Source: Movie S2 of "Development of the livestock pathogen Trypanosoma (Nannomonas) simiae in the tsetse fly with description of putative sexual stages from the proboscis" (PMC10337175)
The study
The authors feed tsetse flies (Glossina pallidipes) cultured procyclic forms of T. simiae, a livestock parasite, dissect the flies about 19 to 31 days later, and describe the trypanosomes in the midgut, proventriculus and proboscis.

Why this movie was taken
It shows part of a live proboscis dissected from an infected fly. The hypopharynx is the thin tube that carries saliva to the tip of the proboscis; its open end is surrounded by finger-like projections. In this preparation it lies next to the tip of the labrum, another proboscis part. After a title card, the first part is at lower magnification and the second at higher magnification. No fluorescent marker is described for this movie; it appears to be transmitted light, so colours are not a stain or reporter. The parasite line (wild type or modified), exact day, frame interval and scale are not stated.

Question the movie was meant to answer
Are trypanosomes present in the hypopharynx, and if so, where are they, what do they look like and how do they behave?

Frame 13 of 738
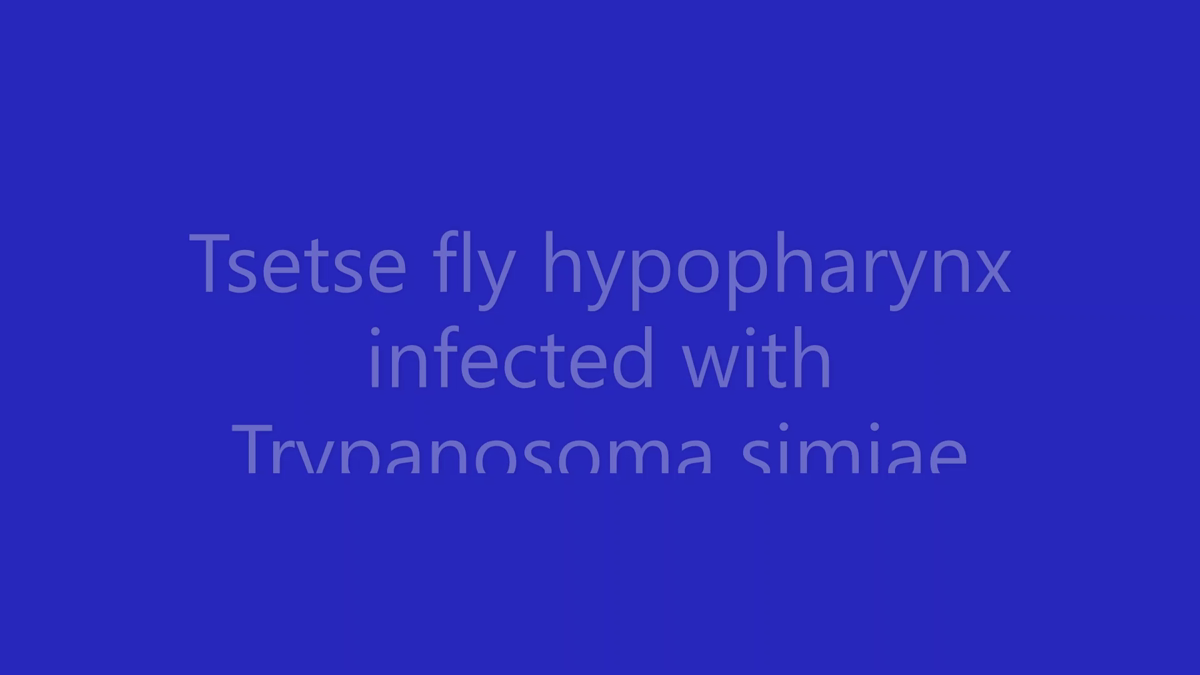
The system is a livestock parasite at the last stop inside its vector. Trypanosoma simiae belongs to the subgenus Nannomonas, and in this group, as known mainly from T. congolense, procyclic forms multiply in the tsetse midgut, migrate forward through the proventriculus and settle in the proboscis. There, epimastigotes attach by the flagellum to the wall of the labrum, the food canal, and divide; their descendants enter the hypopharynx and mature into metacyclics, the small, free-swimming forms coated with variant surface glycoprotein that can infect a mammal. The hypopharynx is a narrow cuticular tube that carries saliva from the salivary glands to the proboscis tip, so parasites inside it would be expelled into the skin when the fly bites.

These flies were fed cultured procyclics, so trypanosomes in the tube would suggest that the line can progress far along its cycle, although only shape, surface coat or infectivity could show that they are mature metacyclics. The movie should show whether cells lie inside the tube, and whether they swim, attach or escape at its open end.

The title card names the hypopharynx as infected, but no tissue or parasite is visible yet, so the state of the infection cannot be judged.

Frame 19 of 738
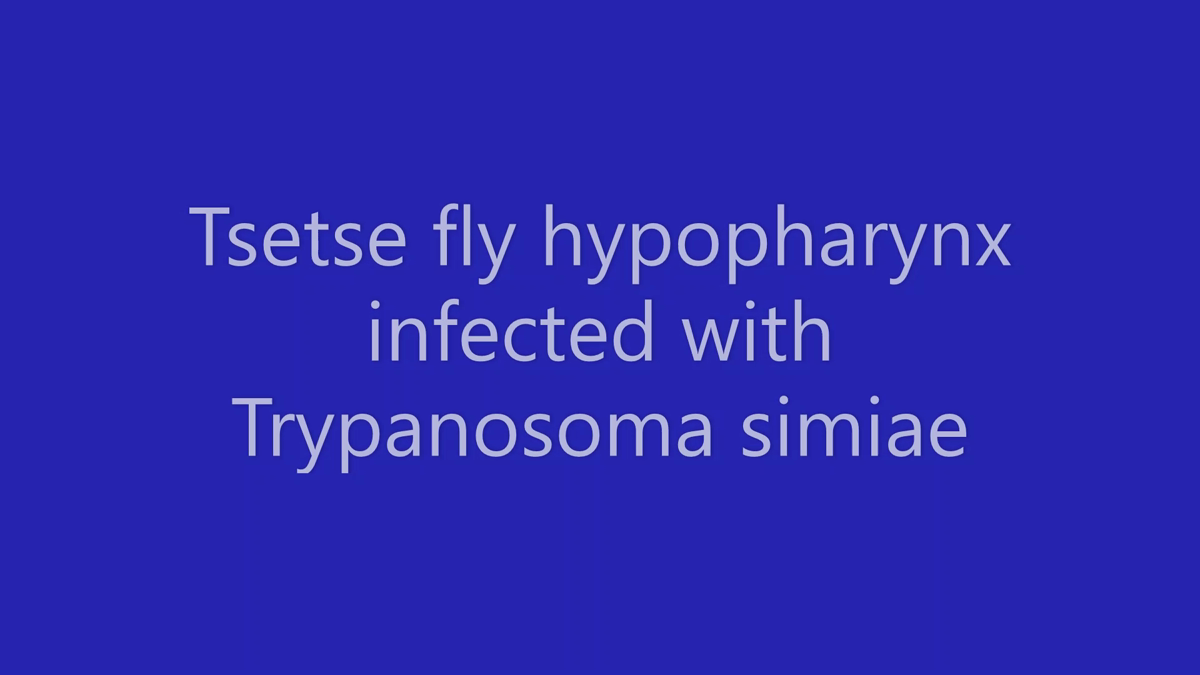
Neither the hypopharynx nor any trypanosome has come into view yet, so this interval says nothing new about the infection. The title now names the parasite in full as Trypanosoma simiae, but that is the authors' identification, and no cell is yet visible to support it.

When the tissue appears, position will matter most. Trypanosomes enclosed by the hypopharynx wall would be in the saliva's path to the host, whereas cells lying over the neighbouring labrum, or loose in the fluid around it, could have been released from the food canal during dissection. Cells that keep moving along the tube without crossing its wall would be the stronger evidence of a true hypopharynx infection.

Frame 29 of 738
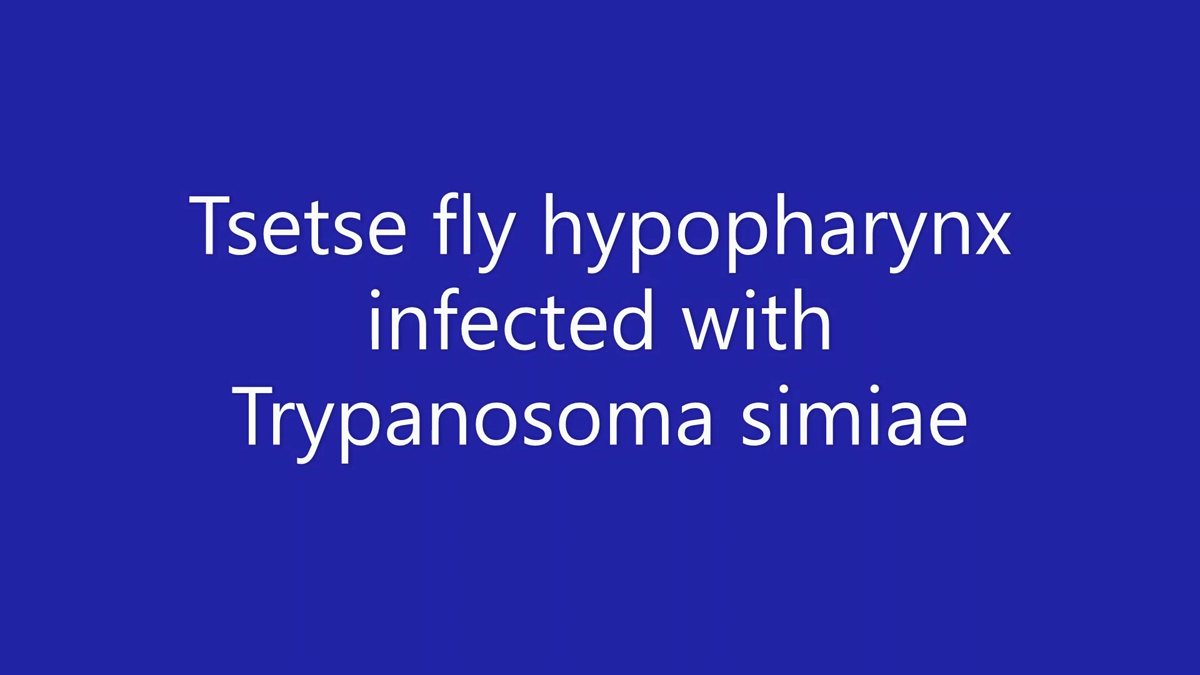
The hypopharynx and its parasites are still out of view behind the title card, so this interval shows no biology and leaves the question of infection where it was.

Once live tissue appears, movement will help separate living cells from inert particles, though less well one stage from another. In the related T. congolense, epimastigotes are held to the labrum wall by the flagellum, so their bodies wave while one end stays put. The hypopharynx of that species holds both attached and unattached forms of various lengths, which move vigorously on the spot but make little progress along the tube (PMC5606065). A trypanosome swims by beating a flagellum attached along its body, so active cells should flex and wriggle individually. Particles carried by leaking saliva would instead drift together in one direction. Flexing in place inside the tube would therefore fit a live infection, but would not separate attached developmental forms from free metacyclics, nor prove that any are infective.

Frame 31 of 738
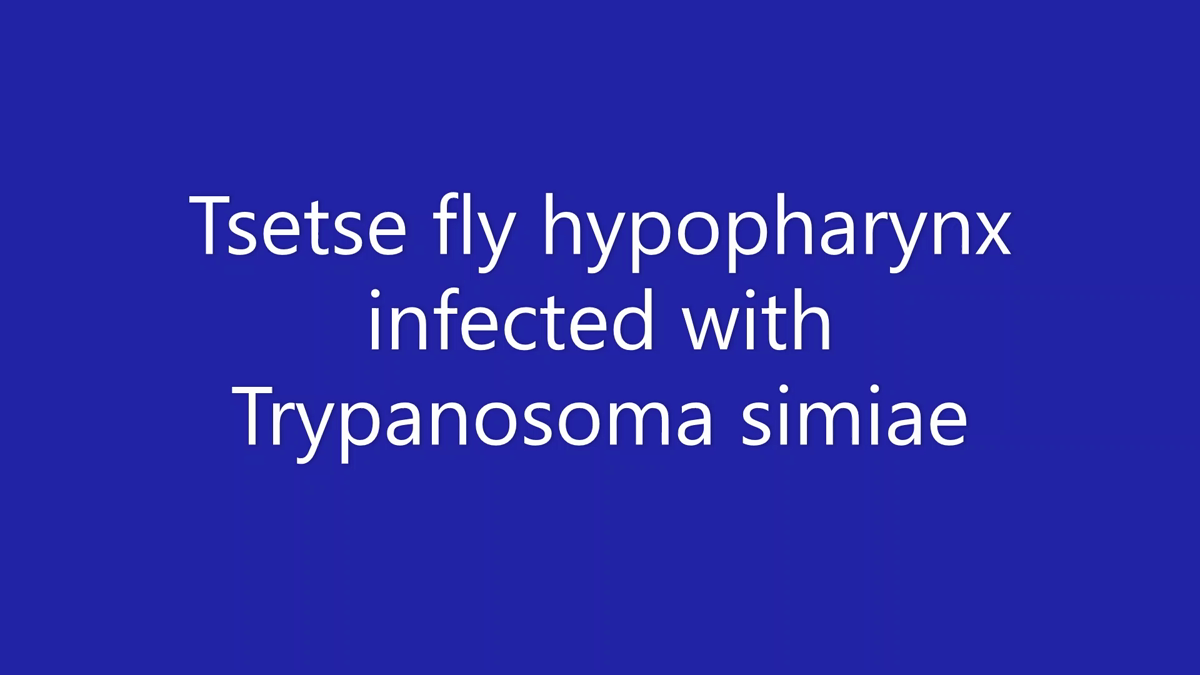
The hypopharynx and any trypanosomes in it remain hidden behind the unchanged title card, so the infection cannot yet be judged and nothing earlier needs correcting.

One further point will help in reading the live tissue. In related Nannomonas species, the salivary glands themselves are not colonised; parasites probably enter the hypopharynx from the proboscis side, through its open tip, after leaving the labrum. If T. simiae does the same, the tip would serve as both the way in and the way out. A trypanosome seen near the finger-like projections could therefore be entering, leaving or merely passing, and only its path over successive frames could tell these apart. Because dissection removes the fly's normal control of salivation, any exit seen here would show that cells can pass through the opening, not how many a biting fly would deliver.

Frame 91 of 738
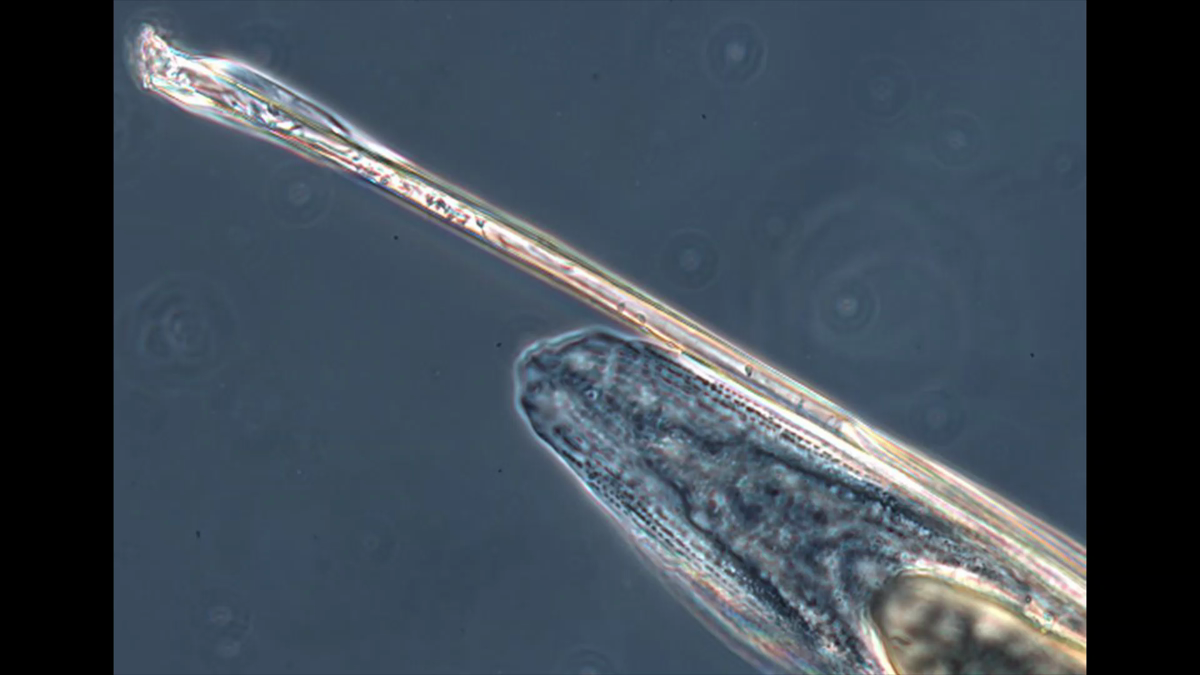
The hypopharynx is now in view, and its saliva channel holds many small bodies, probably trypanosomes crowded into the stretch nearest the opening. They lie in a line between the tube's bright, refractile cuticle walls, densest from just behind the frayed, finger-like tip back along roughly the first third of the visible tube, with only scattered specks further back, where it runs beside the blunt tip of the labrum. The surrounding fluid has no obvious elongated cells, so parasites spilled from the food canal are a less likely explanation, though saliva granules or debris in the tube remain possible.

If these are parasites, gathering at the outlet would place them where the next salivation could carry them into a host. It would also fit entry through the tip, as proposed for related species, or saliva having pushed them forward during dissection. One still view cannot show swimming, attachment or stage.

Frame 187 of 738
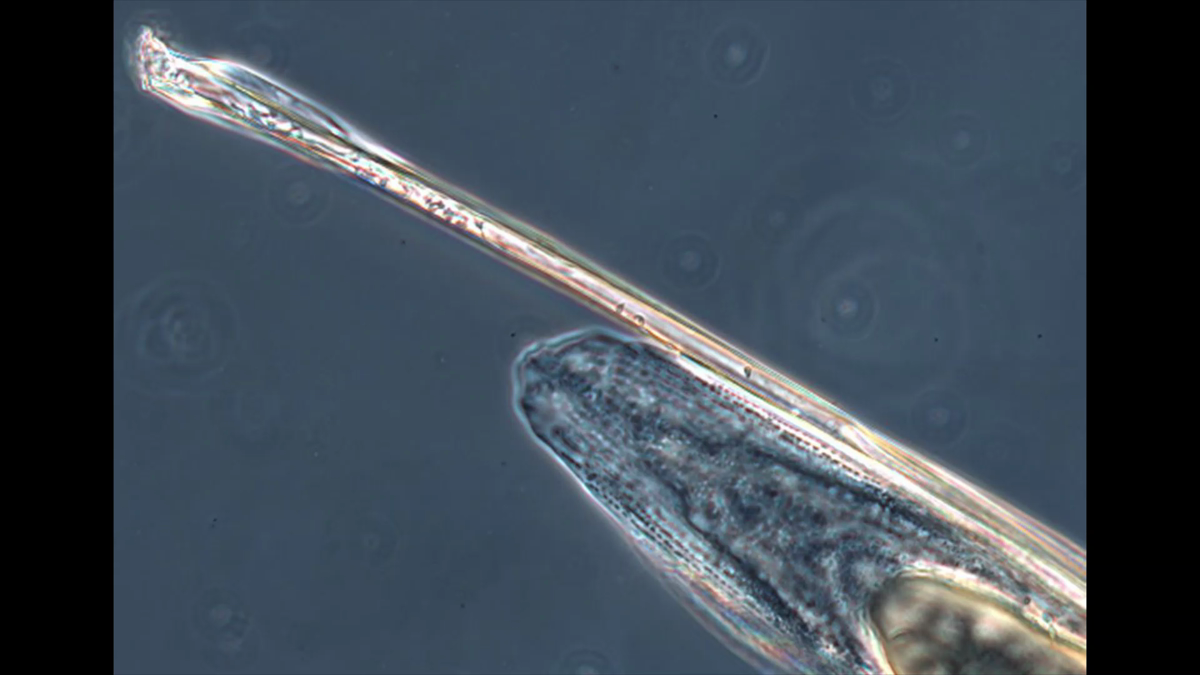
The crowd in the hypopharynx is alive in place: some of the small bodies behind the finger-like tip change shape while the crowd stays where it is, so they are very probably trypanosomes beating in the saliva channel. The focus shifts and returns during this interval and accounts for much of the altered pattern, but near its end, while the walls and the specks beside the labrum look identical from one view to the next, bodies in the dense group, in the swollen part of the tube and just inside the opening still change shape individually. Saliva granules would not do this one by one.

None can be seen leaving through the opening or spreading back along the tube, and there is no shared drift, so saliva is not visibly flushing the channel. The specks further back, beside the labrum, keep their positions and show no movement of their own, and could be resting cells or debris. Bending without progress could mean that cells are confined by crowding or attached; in T. congolense, trypanosomes in the hypopharynx likewise move vigorously in place with little progress along it (PMC5606065).

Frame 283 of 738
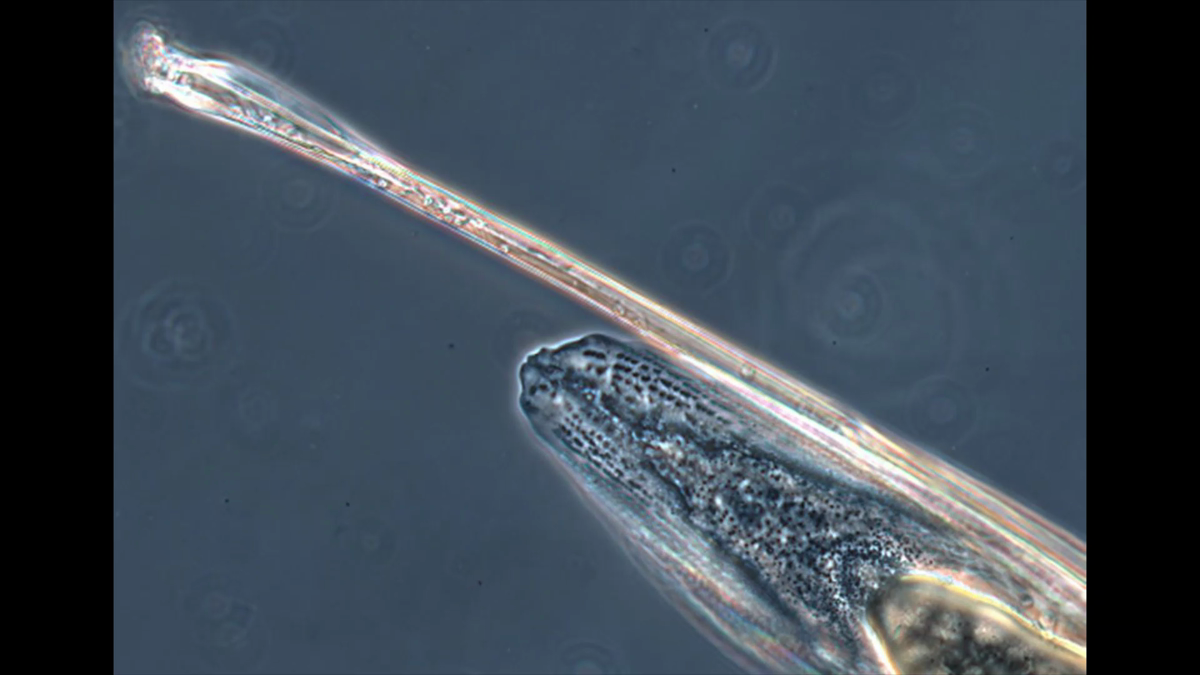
The hypopharynx still holds its crowd of trypanosomes in the stretch behind the finger-like tip, some of them still moving in place, and the tube shows no flushing, emptying or spread toward its base. The focus moves through the preparation for most of the interval, so much of the changed pattern cannot be credited to flagellar beating. Around frames 223 to 235, however, it is nearly steady, and single bodies in the dense group change outline while the walls and labrum do not; bodies just inside the opening also shift in shape. The bodies remain bounded by the tube's walls, which fits cells inside the saliva channel. Further back, a dark slender body comes into view in the open stretch toward the labrum as the focus moves. The specks level with the labrum tip blur and reappear as rings in their old places, so nothing suggests that they swim.

The labrum's dark dots sharpen gradually across its surface, many in regular rows near its edges, without travelling. They are therefore probably fixed cuticle sculpturing coming into focus rather than attached epimastigotes, which in the same study's film of an infected labrum form a dense, waving carpet of slender cells. The part of the labrum in view thus gives no evidence of a parasite source feeding the hypopharynx.

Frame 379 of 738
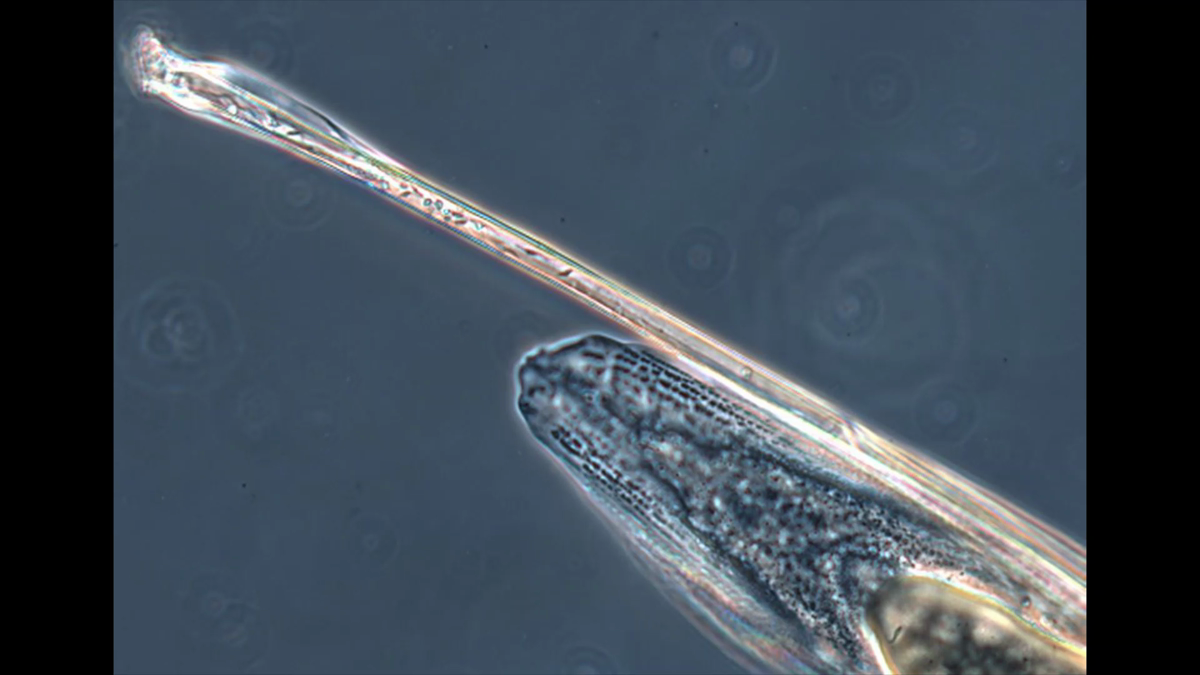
The hypopharynx now looks convincingly infected with live cells: as the focal plane settles within its channel, many of the packed bodies resolve as short, dark forms, some slender and lying along the tube's axis and others rounded or ring-like, and several change shape in place. That mixture fits trypanosomes seen at different angles better than saliva granules. Some are also visible further from the tip, almost level with the end of the labrum, so the population reaches deeper than I first described. This is probably better focus rather than cells spreading backward.

Several bodies are moving under their own power. From about frame 337 the focus is steady for several views at a time, yet cells in the dense group turn from slender to rounded or back, one in the swollen part near the tip changes outline, and a dark cell in the open stretch toward the labrum shifts shape by the end, while the tube walls and the labrum's cuticle stay the same. Flagellar beating explains this; refocusing does not.

None travels along the tube or leaves through the finger-like tip, so the cells are wriggling in place and saliva is still not flushing them out. Their small size would suit metacyclics or their precursors, though stage remains unproven.

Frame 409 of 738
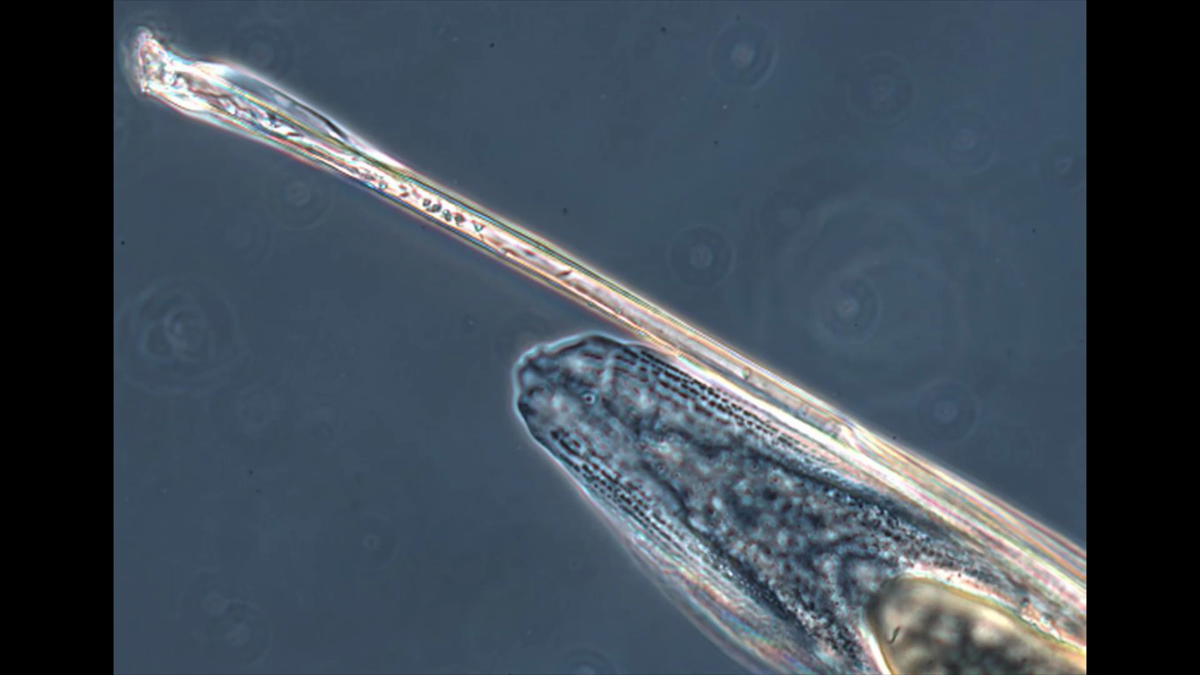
The trypanosomes in the hypopharynx keep working in place over this short interval. The compact group partway along the channel and the dark, slender body nearer the labrum hold their positions, and nothing leaves through the finger-like tip. Saliva is therefore still not visibly carrying cells forward, and none makes a long swim along the tube.

Bodies in the compact group go from pale, ring-like outlines to darker, more oblique forms without the group moving. A focus change around frame 391, also visible in the labrum, explains part of this. Afterwards the walls, the labrum and the slender body nearer it stay the same between views while bodies in the compact group and near the tip go on changing outline, so these cells are bending or turning on the spot. Some look rounded at one moment and elongated at another, so a single view is a poor guide to shape.

Crowding or attachment could hold them there, and this magnification shows no clear flagellum to decide which. The slender body nearer the labrum shows no movement of its own here and may be resting.

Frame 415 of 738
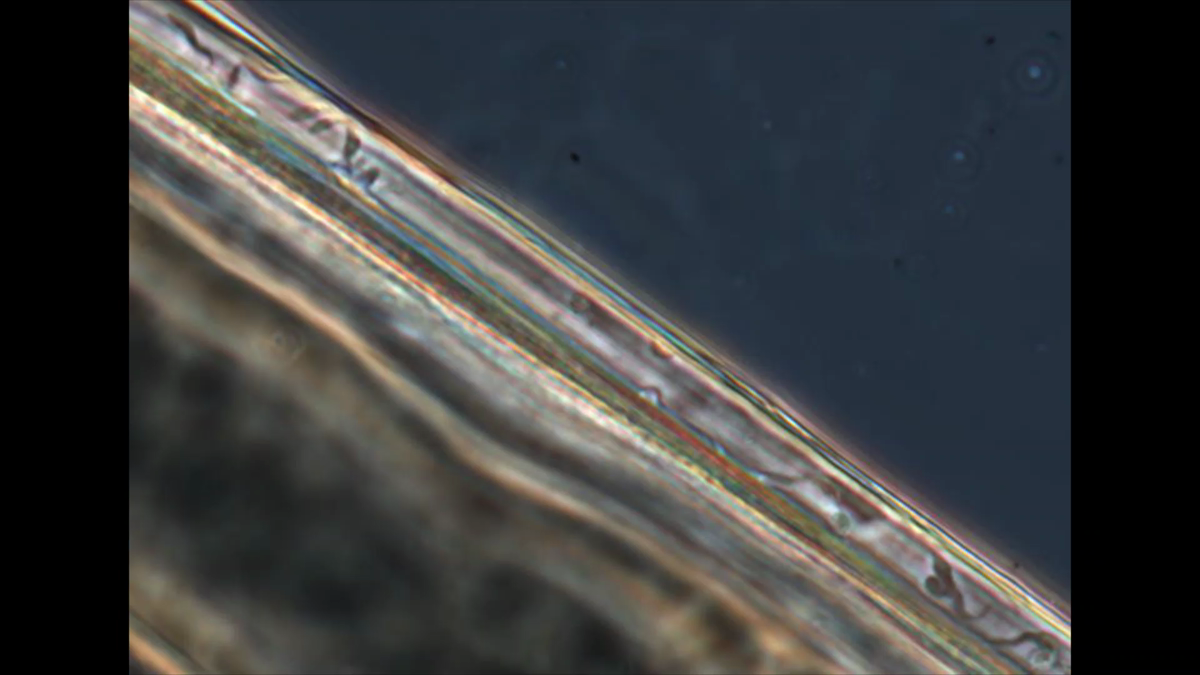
The hypopharynx now shows its contents as recognisable trypanosomes: slender, curved bodies lie inside the saliva channel, bounded by its refractile walls. The movie has cut to higher magnification, so the changed arrangement says nothing about movement. At one end of this stretch, a sinuous cell lies near several short, oblique ones; at the other, wavy bodies taper into fine threads, probably free flagella or thin cell ends. This makes saliva granules an unlikely explanation for the elongated forms.

The finger-like tip is out of view and broad tissue, probably the labrum, runs alongside, so this stretch probably lies further back. If so, parasites occupy the deeper tube too, and some of the sparse specks seen there at lower magnification may have been cells. Cells here are loosely spaced, leaving room to swim. Rounded bodies among them could be curled or dying cells, or droplets. The mixed shapes leave stage unresolved.

